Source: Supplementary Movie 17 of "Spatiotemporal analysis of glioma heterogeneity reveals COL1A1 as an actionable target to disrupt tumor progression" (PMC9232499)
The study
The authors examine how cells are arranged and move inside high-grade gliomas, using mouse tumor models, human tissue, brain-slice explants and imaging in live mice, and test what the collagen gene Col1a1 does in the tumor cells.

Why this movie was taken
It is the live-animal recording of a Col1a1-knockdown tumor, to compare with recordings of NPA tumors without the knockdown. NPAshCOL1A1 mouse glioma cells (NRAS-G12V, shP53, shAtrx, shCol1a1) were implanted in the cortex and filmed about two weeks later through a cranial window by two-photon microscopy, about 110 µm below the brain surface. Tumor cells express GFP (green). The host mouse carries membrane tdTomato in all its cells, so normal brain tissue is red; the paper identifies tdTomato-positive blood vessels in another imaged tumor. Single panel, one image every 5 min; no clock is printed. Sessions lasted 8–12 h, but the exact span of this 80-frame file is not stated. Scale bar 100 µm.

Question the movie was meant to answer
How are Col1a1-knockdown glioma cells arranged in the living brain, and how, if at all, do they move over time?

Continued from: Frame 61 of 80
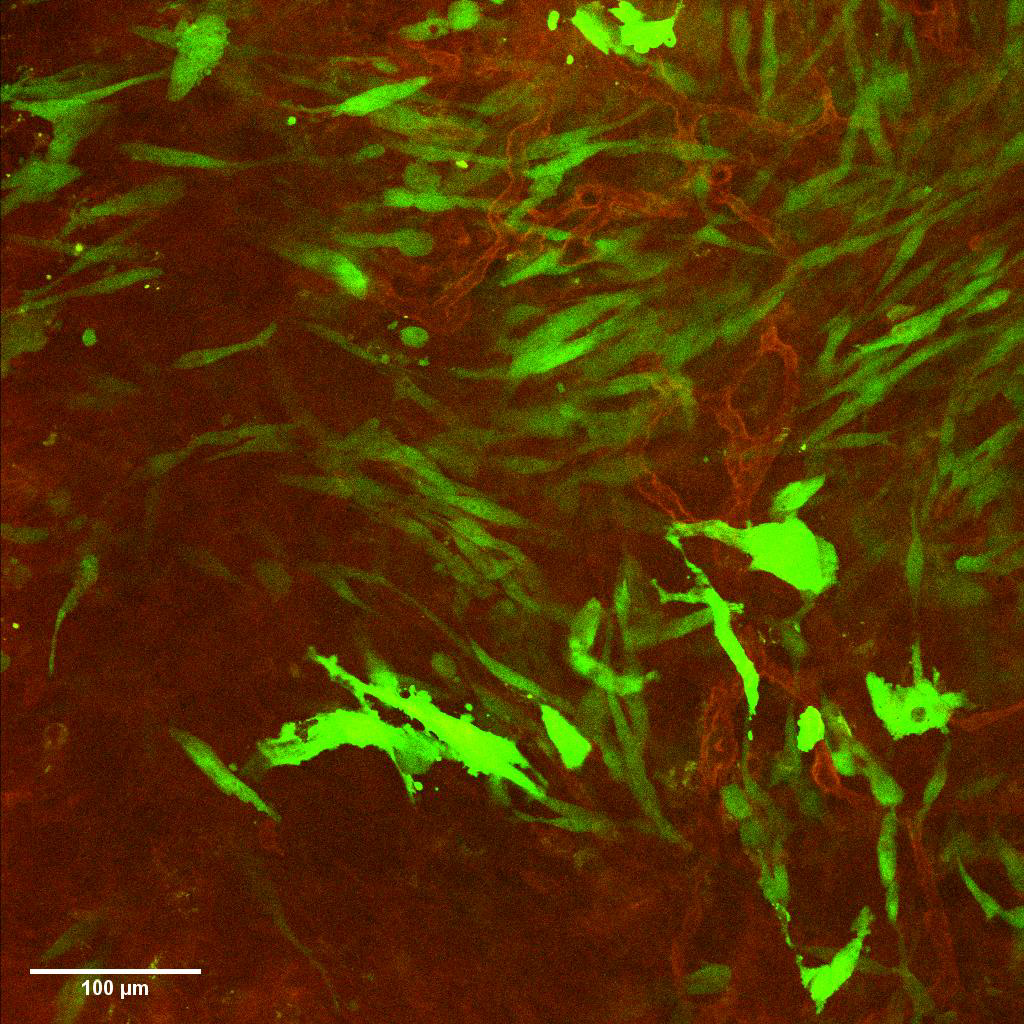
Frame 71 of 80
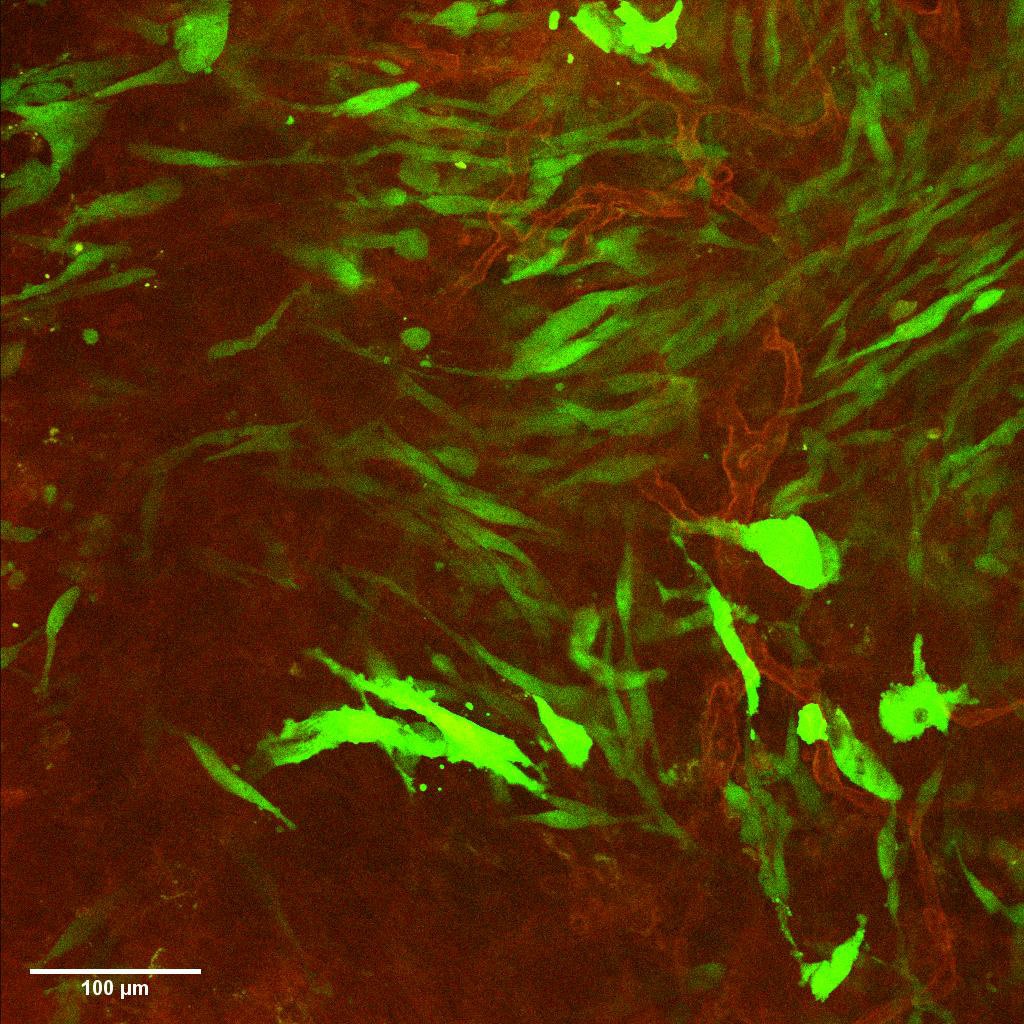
Individual migration continues, with travel in opposite directions. The isolated spindle keeps heading toward the denser side: its thin front advances by almost 30 µm and its rear by about 20 µm in 50 minutes, faster than before, as expected if leading-end extension and rear contraction are now well coupled. At the sparse margin, the cell with the long smooth process moves its swollen body about 20–25 µm along that process while the tip gains about 12 µm. Growing a process and then hauling the body after it is typical of glioma cells in brain.

The daughters of the recent division near the vessels pull apart until a gap opens between them, and one stretches into a spindle while the other stays compact, so they part within about an hour of cleavage.

Beside the brightest cluster, the spindle slims and regains roughly 10 µm at its outer tip, so its travel looks stop-and-go rather than abandoned. The bright cell with the dark opening withdraws another corner without leaving its place. A cell near the vessels brightens, but vessel profiles also change, so a depth shift probably contributes. The aligned groups again show no shared advance, and no new division is clear.

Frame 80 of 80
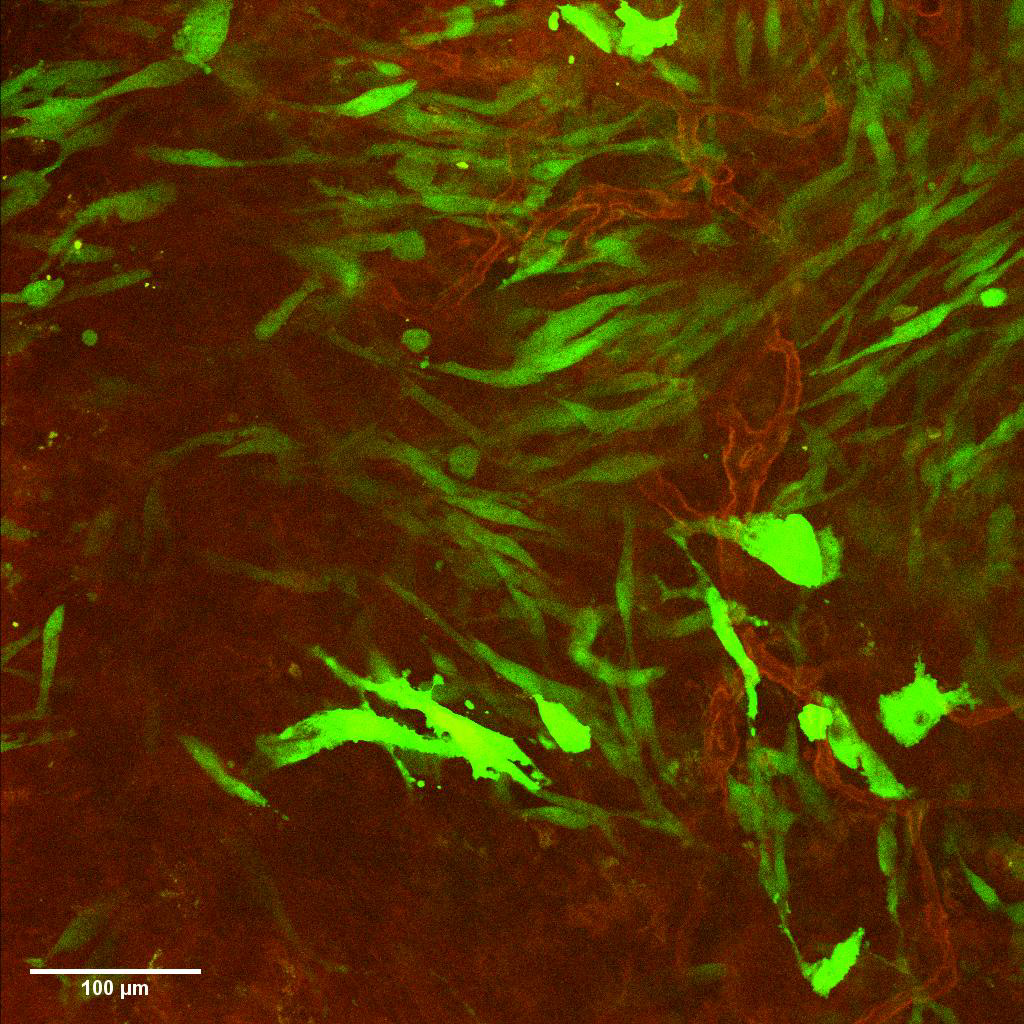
The isolated spindle reaches the edge of the denser cells, where its rear closes in by almost 30 µm while its visible front gains only about 10 µm. It shortens, so rear contraction now outpaces extension, perhaps because neighbours obstruct the tip, although overlap may hide its thin end. At the sparse margin, the other traveller draws its rear another 15 µm or so along its process and regains a slender spindle shape, completing a cycle of extension and body transport.

The spindle beside the brightest cluster instead loses about 20 µm of its thicker outer process, leaving a faint thread: it has probed repeatedly without lasting travel. The bright cell with the dark opening shortens another arm in place. Two cells, one central and one among the aligned spindles, round up, possibly for mitosis, but neither divides.

By the end, local alignment remains without collective advance. That fits weakened coordination after Col1a1 knockdown, but only comparison with unmodified NPA tumors can establish the cause.

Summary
Glioma cells probed, migrated and divided within vascularized cortex. The 80 frames span about 6.6 h at the stated interval. Spindle cells formed locally parallel groups on the denser side throughout, without a visible shared advance: any drift there was 1–2 µm/h and matched that of the host tissue. An isolated spindle was already edging along by about 2.5 h and from 3.3 h travelled roughly 75–80 µm toward the denser side, averaging about 24 µm/h. Its front led at first, then its rear closed in at the dense edge, consistent with alternating leading-process extension and actomyosin contraction. A sparse-margin cell went the opposite way: from about 3.3 h it grew a beaded, later smooth, process ahead of a rounded body, then moved the body along it. Another spindle repeatedly extended and withdrew with little lasting gain. About eight cells rounded, to roughly 20 µm across where clearly outlined, and became two-lobed, probably dividing, between the first 15 minutes and 4.8 h; several pairs of daughters flattened within about 15–30 minutes. The brightest cells largely stayed anchored while remodelling their arms. Vessels entered and left view, so a changing depth probably explains some apparent arrivals and losses.

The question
Partly answered. The knockdown tumor has mixed organization: locally aligned spindles on the denser side, with sparse, variably oriented cells elsewhere (frames 1, 41 and 80). Some cells clearly move individually and in opposite directions: the isolated spindle in frames 41–80, and the sparse-margin traveller in the same frames. Others probe in place. No sustained collective stream is evident, although slow or two-way sliding inside crowded groups could be missed. More cells appear at the upper left edge from about frame 31, but arrival and a depth change cannot be separated. In the companion live recordings of NPA tumors without the knockdown (Movies 14–16), tumor cells fill most of the plane, against about a quarter here, and one shows long parallel bundles across the field; the other two are crowded but less uniformly aligned. Density is thus the plainest difference, and density alone matters: in culture, sparse NPA cells swarm while dense ones form streams (PMC11095212). The same group reports that lowering COL1A1 eliminated aligned streams in tumors (PMC11095212), whereas some local alignment remains in this plane. One plane from one tumor cannot show that Col1a1 loss caused the pattern; density- and depth-matched recordings and collagen measurements are needed.

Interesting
1. The brightest cells lose fine branches and beaded connections between frames 1 and 80 while mostly keeping their places. They may be an anchored, networked state, or cells stressed by imaging or high GFP. The simplification is fairly certain, its cause is not. Test with lower laser exposure, calcium imaging and volumetric stacks.

2. A round body near the vessel loop at the edge of the dense region stays round and undivided from about frame 18 to frame 80, over 5 h. It is only about 13–14 µm across, smaller than most cells that rounded and then split, so an arrested mitosis is less likely than a dying cell or a process seen end-on. Confidence is low. A histone reporter, a caspase sensor and z-stacks would distinguish them.

3. One bright cell near a vessel encloses a dark opening that narrows from roughly 11 µm in frames 12–22 to about 6 µm in frame 80, where it is still present though the cell is now much brighter. Host membrane signal is not raised inside it, which argues against a wrapped capillary; a vacuole, an engulfed cell or a GFP-poor nucleus remain possible, and a depth change could also narrow it. Confidence is low. Labelled plasma, nuclear and membrane markers in the tumor cells and 3D imaging would test this.

